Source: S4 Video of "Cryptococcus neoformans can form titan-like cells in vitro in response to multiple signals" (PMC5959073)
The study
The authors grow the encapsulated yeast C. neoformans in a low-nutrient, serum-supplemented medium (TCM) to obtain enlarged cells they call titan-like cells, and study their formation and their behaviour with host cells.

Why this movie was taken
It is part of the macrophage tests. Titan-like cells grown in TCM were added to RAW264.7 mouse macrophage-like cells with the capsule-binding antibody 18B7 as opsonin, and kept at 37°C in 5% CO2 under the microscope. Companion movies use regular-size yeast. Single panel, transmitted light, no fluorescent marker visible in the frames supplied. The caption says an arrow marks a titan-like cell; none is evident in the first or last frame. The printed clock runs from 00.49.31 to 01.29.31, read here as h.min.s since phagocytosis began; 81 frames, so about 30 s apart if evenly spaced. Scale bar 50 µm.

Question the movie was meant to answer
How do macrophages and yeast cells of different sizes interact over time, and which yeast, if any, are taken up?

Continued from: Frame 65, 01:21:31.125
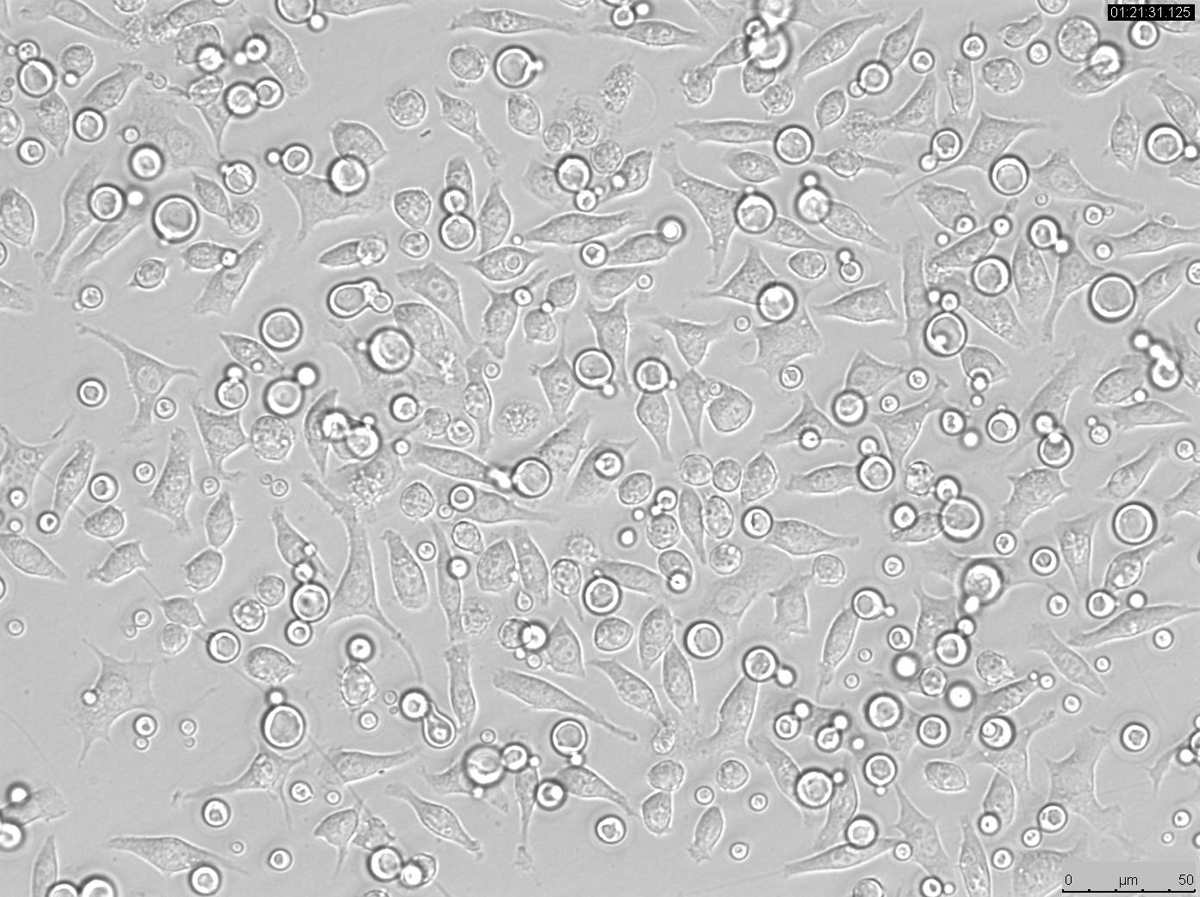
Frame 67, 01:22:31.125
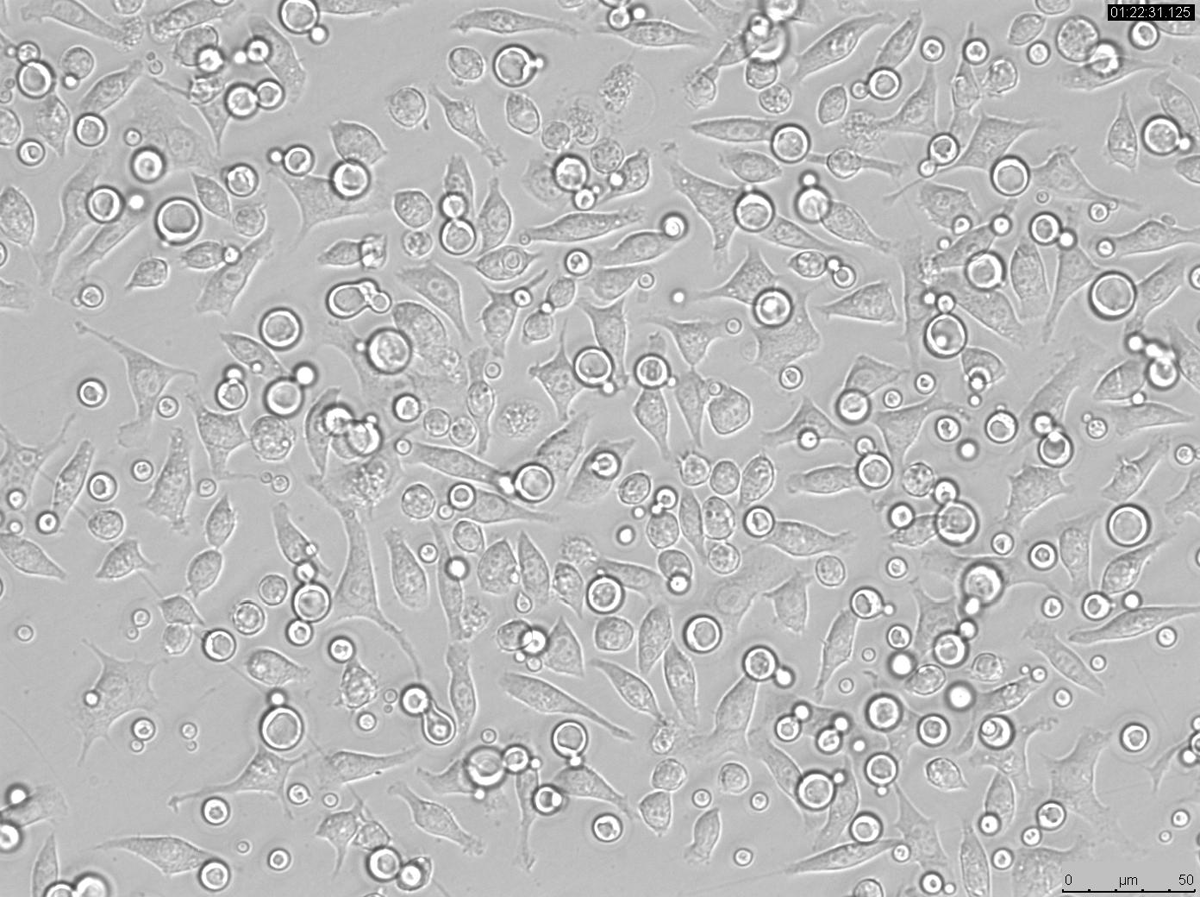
Some yeast are still loose above the macrophage layer, so chance delivery deserves more weight beside traction. In a cell-free gap near the upper centre, a small body appears as a faint blur by 01:22:01, then becomes a compact bright disc some 6 µm to one side by 01:22:31. A small yeast settling from above fits best; lifting off a nearby host and drifting in is also possible, but budding in place is not.

Loosely held yeast remain mobile too. Just left of that gap, a yeast about 9 µm wide slips roughly 6 µm from a macrophage's tip, mostly in the first 30 seconds. In the lower left, the yeast beside the granular macrophage moves another 7 µm sideways, further weakening capture. Conversely, right of the gap, a small budded-looking pair swings about 4 µm until one member meets a rounded macrophage, by drift or a tether.

The large yeast shift only 1 to 2 µm, and no cup closes around any.

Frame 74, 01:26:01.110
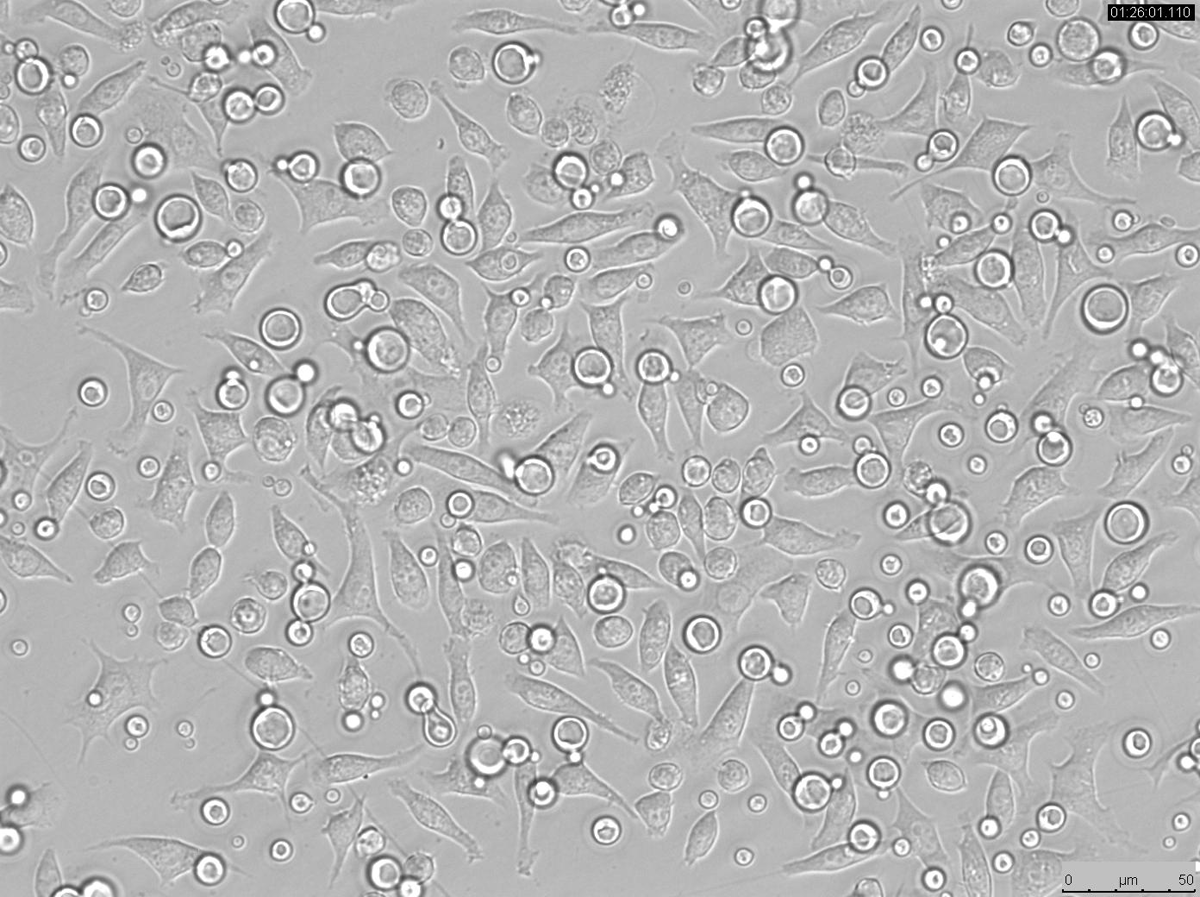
The yeast of about 10 µm in the lower centre now parts from the rounded macrophage it had overlapped since 01:02. It slides over the host's rim and by about 01:25 sits beside it, wedged against a second, angular macrophage, with a crisp complete ring. It was therefore most likely held on the upper surface throughout and never ingested, so capture and climbing onto a host need not lead to engulfment.

Yeast are still landing on the macrophage layer, so gravity as well as hosts brings the two together. In the right half, a blur appears in a space between cells at 01:25:01, sharpens by 01:25:31 and ends as a small ringed yeast. The bright disc that arrived near the upper centre has meanwhile resolved into a thin ring with little travel, which strengthens the settling explanation.

Right of the upper centre, a yeast about 14 µm wide creeps some 5 µm along the edge of a macrophage with its ring complete; no cup closes. In the lower left, the yeast near the granular macrophage comes back about 7 µm as its host lengthens, again suggesting a loose attachment.

A yeast about 17 µm wide in the upper left keeps a dark, notched interior while barely moving, probably through slight rolling or vacuole shift.

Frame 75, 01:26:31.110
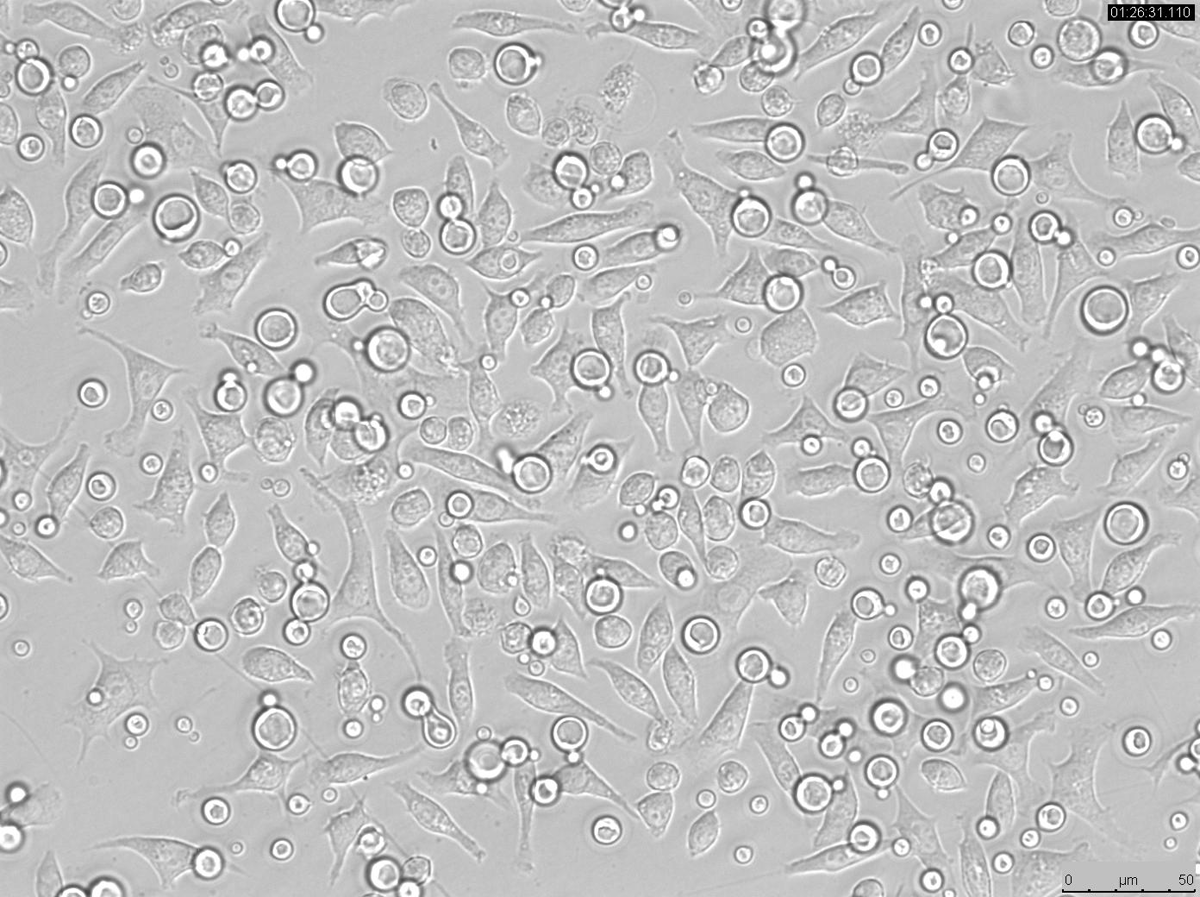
The macrophages keep reworking their own edges while no large yeast advances toward uptake. Left of the upper centre, the rounded macrophage lying against an elongated one changes within 30 seconds from a broad granular lobe to a narrower, pointed shape with a bright patch, overlapping its neighbour more. Cortical contraction probably folds or thickens it. This is one macrophage moving against another, so it says nothing about phagocytosis.

Near the upper right, a rounded macrophage becomes angular and ridged within the same 30 seconds, probably through renewed ruffling or cortical contraction.

Smaller yeast remain mobile even on a host. In the right half, one lying over a macrophage shifts about 4 µm toward that cell's margin while the host's edge turns ragged. This suggests movement on the upper surface, although transport inside the cell cannot be excluded. The large yeast shift only 1 to 2 µm and keep complete rings; no closing cup is visible.

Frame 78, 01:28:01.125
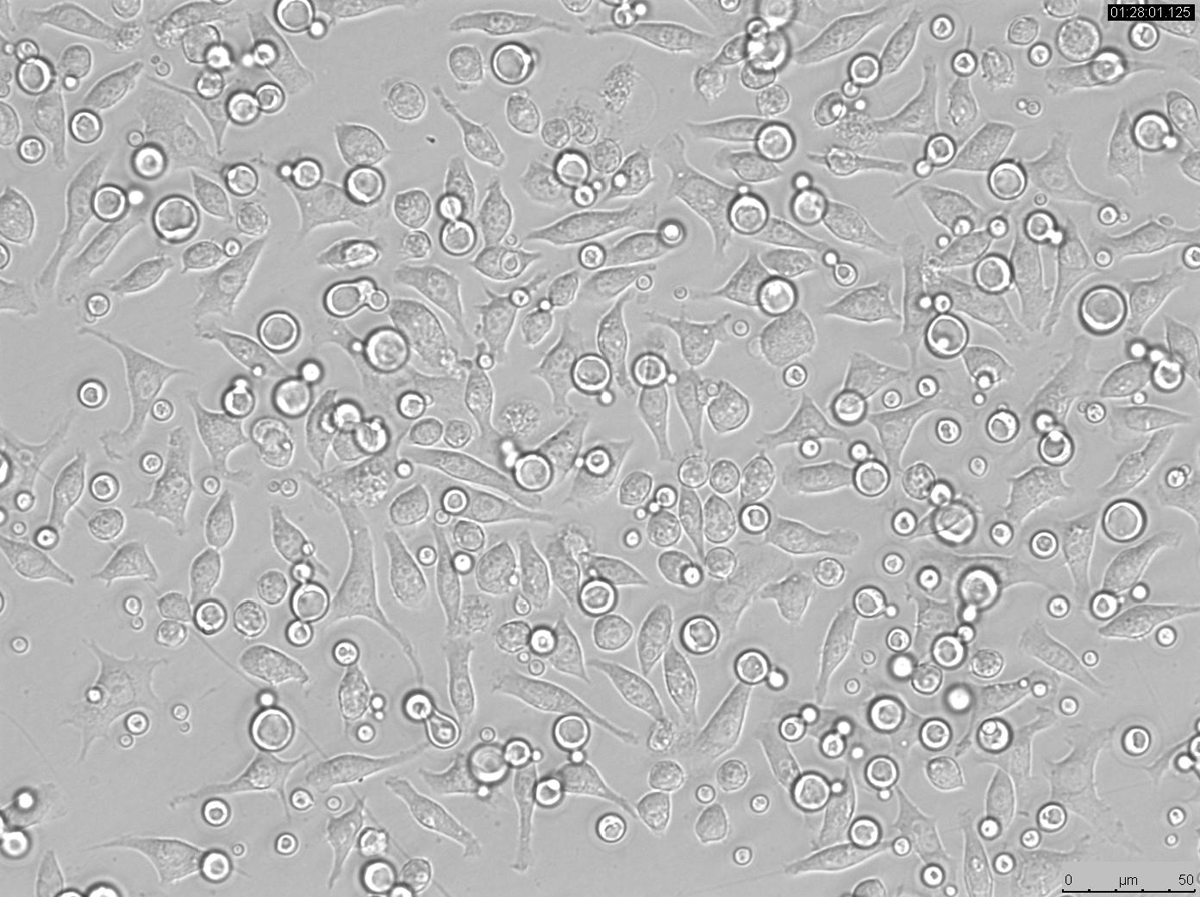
Another macrophage divides. To the left of the centre, a large rounded granular cell below two big yeast elongates at 01:27:30, and at 01:28 a furrow cuts into both sides. A small bright body, perhaps a yeast, sits in or on one half and would pass to that daughter.

Gravity and fluid keep delivering small yeast, here probably budding pairs. In the upper right, a faint blur gives way to a bright disc by 01:27:01, then sharpens into two small touching yeast. Further left, another small pair appears as bright discs in the same 30 seconds and ends against a rounded macrophage. Both fit settling with sideways drift, and their shared timing suggests a brief local current. Antibody-coated capsule could now tether the second pair, but contact alone does not show binding.

In the upper right, an angular macrophage draws in its corners and becomes a compact oval, as cortical contraction would produce.

Most large yeast shift only 1 to 3 µm and keep complete rings. One about 13 µm wide in the lower left moves some 7 µm to the edge of the daughter macrophages that formed at 01:01, by traction or drift: contact again, but still no visible uptake.

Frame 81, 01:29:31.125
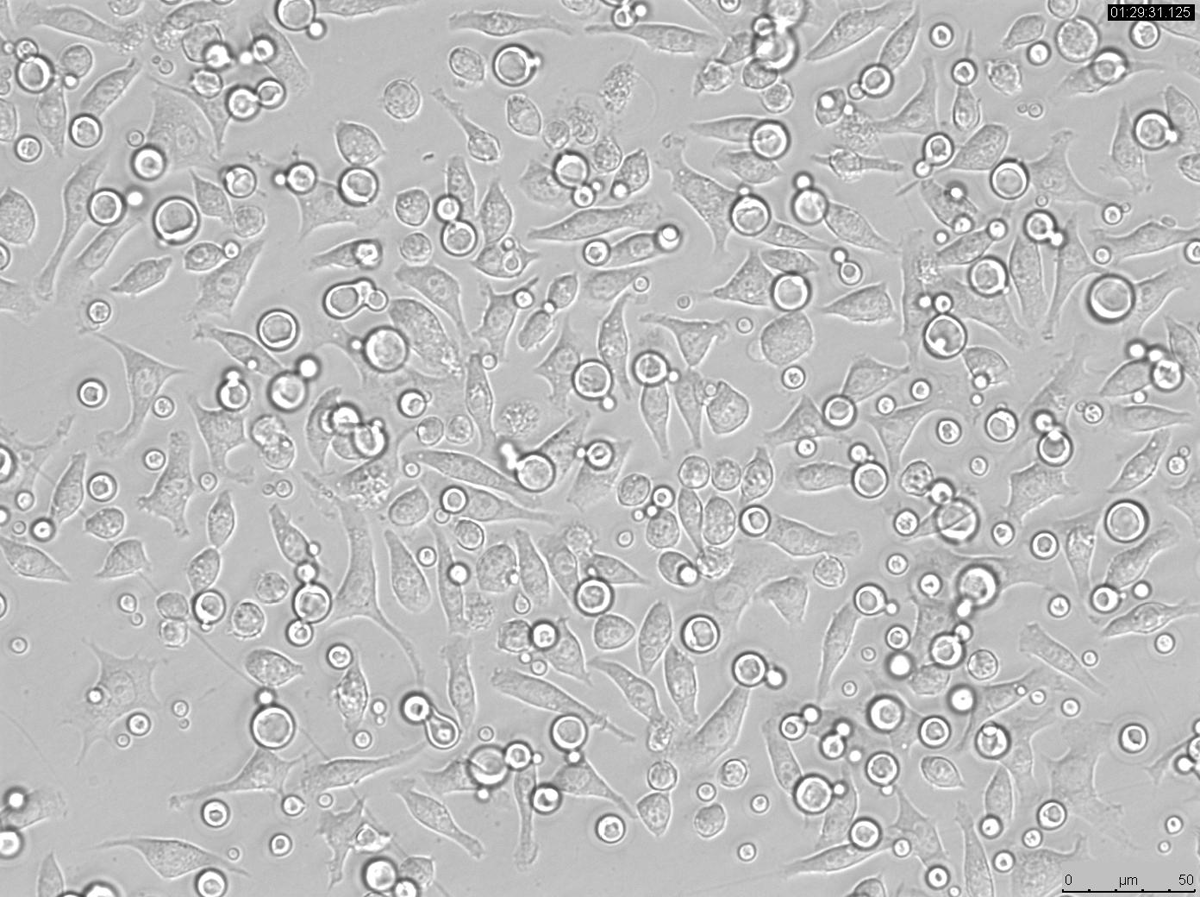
A small body, probably a yeast, now lands directly on a macrophage. In the upper right, a blur appears over the host at 01:29:01 and sharpens within its outline by 01:29:31. Overlap can therefore arise by settling alone, which weakens overlap as evidence of uptake elsewhere.

The macrophage left of the centre that furrowed at 01:28 is now two lobes, with the small bright body kept by one.

Traction remains plausible for larger targets. Near the right edge, a yeast about 17 µm wide moves some 5 µm toward a neighbouring macrophage; capsule-antibody adhesion and actin-myosin pulling could explain that, as could drift, and its ring stays complete. In the upper right, a medium-sized yeast shifts about 6 µm, bringing its bud close to one of the small settled cells, so not every small neighbour is a bud.

Left of the upper centre, the macrophage beside the elongated one is bright and rounded again. By the movie's end, macrophages have contacted and perhaps moved large yeast without visibly engulfing one. Among small yeast, one held as a thin ring inside a host since about 01:18 is probably ingested, and another still sits in an open crescent.

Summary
RAW264.7 macrophages share the dish with *C. neoformans* of mixed size, from about 5 to 17 µm without the unseen capsule. Antibody 18B7 should link capsule to Fcγ receptors, which in other work drive an actin cup around the target. At 00:49 contact was already widespread. Through 01:29 the macrophages kept extending, contracting and blebbing, and at least five divided. Most large yeast shifted only a few micrometres and kept complete rings. The marked titan-like cell, about 15 µm wide and arrowed from 00:59 to 01:19, stayed exposed beside its neighbour.

Smaller yeast had varied fates. One of about 6 µm came within a host's outline at 00:52 and by 01:18 was a thin ring level with its cytoplasm, so it was probably ingested. Another, about 5 µm wide with a bud, met a macrophage at 01:12 and from 01:15 sat in a pale crescent that never closed. Two of roughly 9 to 10 µm lay over hosts and later slid off, showing surface attachment. From about 01:22, more small yeast settled onto the layer. Several large yeast grew new buds.

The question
The movie answers partly. For large yeast the result is fairly clear: macrophages touch and may tug them, but no visible engulfment occurs in these 40 minutes. The marked cell shows this at 01:08 and 01:15 with the arrow, and at 01:21 and 01:29 without it. In the companion movie of regular-size yeast from the same medium, a macrophage draws a yeast fully inside in about ten minutes, so 40 minutes would be long enough for an ordinary target. Reduced uptake of titan cells is also known from earlier work [PMC2887476]. The movie cannot show that size alone is the cause, because capsule thickness, antibody coverage and receptor engagement are not seen.

For small yeast, one probable uptake (00:52 to 01:18) and one open cup (01:15 to 01:29) suggest that these macrophages can still respond to the antibody. Overlap alone proves nothing here, since two overlapping yeast came off again (01:08 to 01:11 and 01:20 to 01:25). Events before 00:49 are missing.

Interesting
1. At least five macrophages divided between 01:00 and 01:29 (two at about 01:00 to 01:01, then about 01:04, 01:13 and 01:28), and another rounded up from 01:12. Cells that round up for mitosis may be poor at making cups, which would lower uptake for a while. I am confident of the divisions, unsure of that effect. A DNA dye with an inside/outside yeast stain, scored by cell-cycle stage, would test it.

2. Large yeast budded while macrophages touched them. On two, buds too small to resolve clearly before about 01:07 grew to roughly 3 µm wide by 01:29. Titan cells produce ordinary-sized daughters in other work [PMC5959062], so large mothers might keep supplying small cells that can be eaten. Whether the late-settling small yeast came from them is a guess. Pulse-labelling mother walls would trace origin and fate.

3. The crescent around the small budding pair stayed open for about 15 minutes with the bud outside. An attached bud may make a target longer and stall closure, much as sheer size might. Confidence is low. Labelled actin with z-stacks, comparing budded and unbudded yeast of equal width, would separate these.

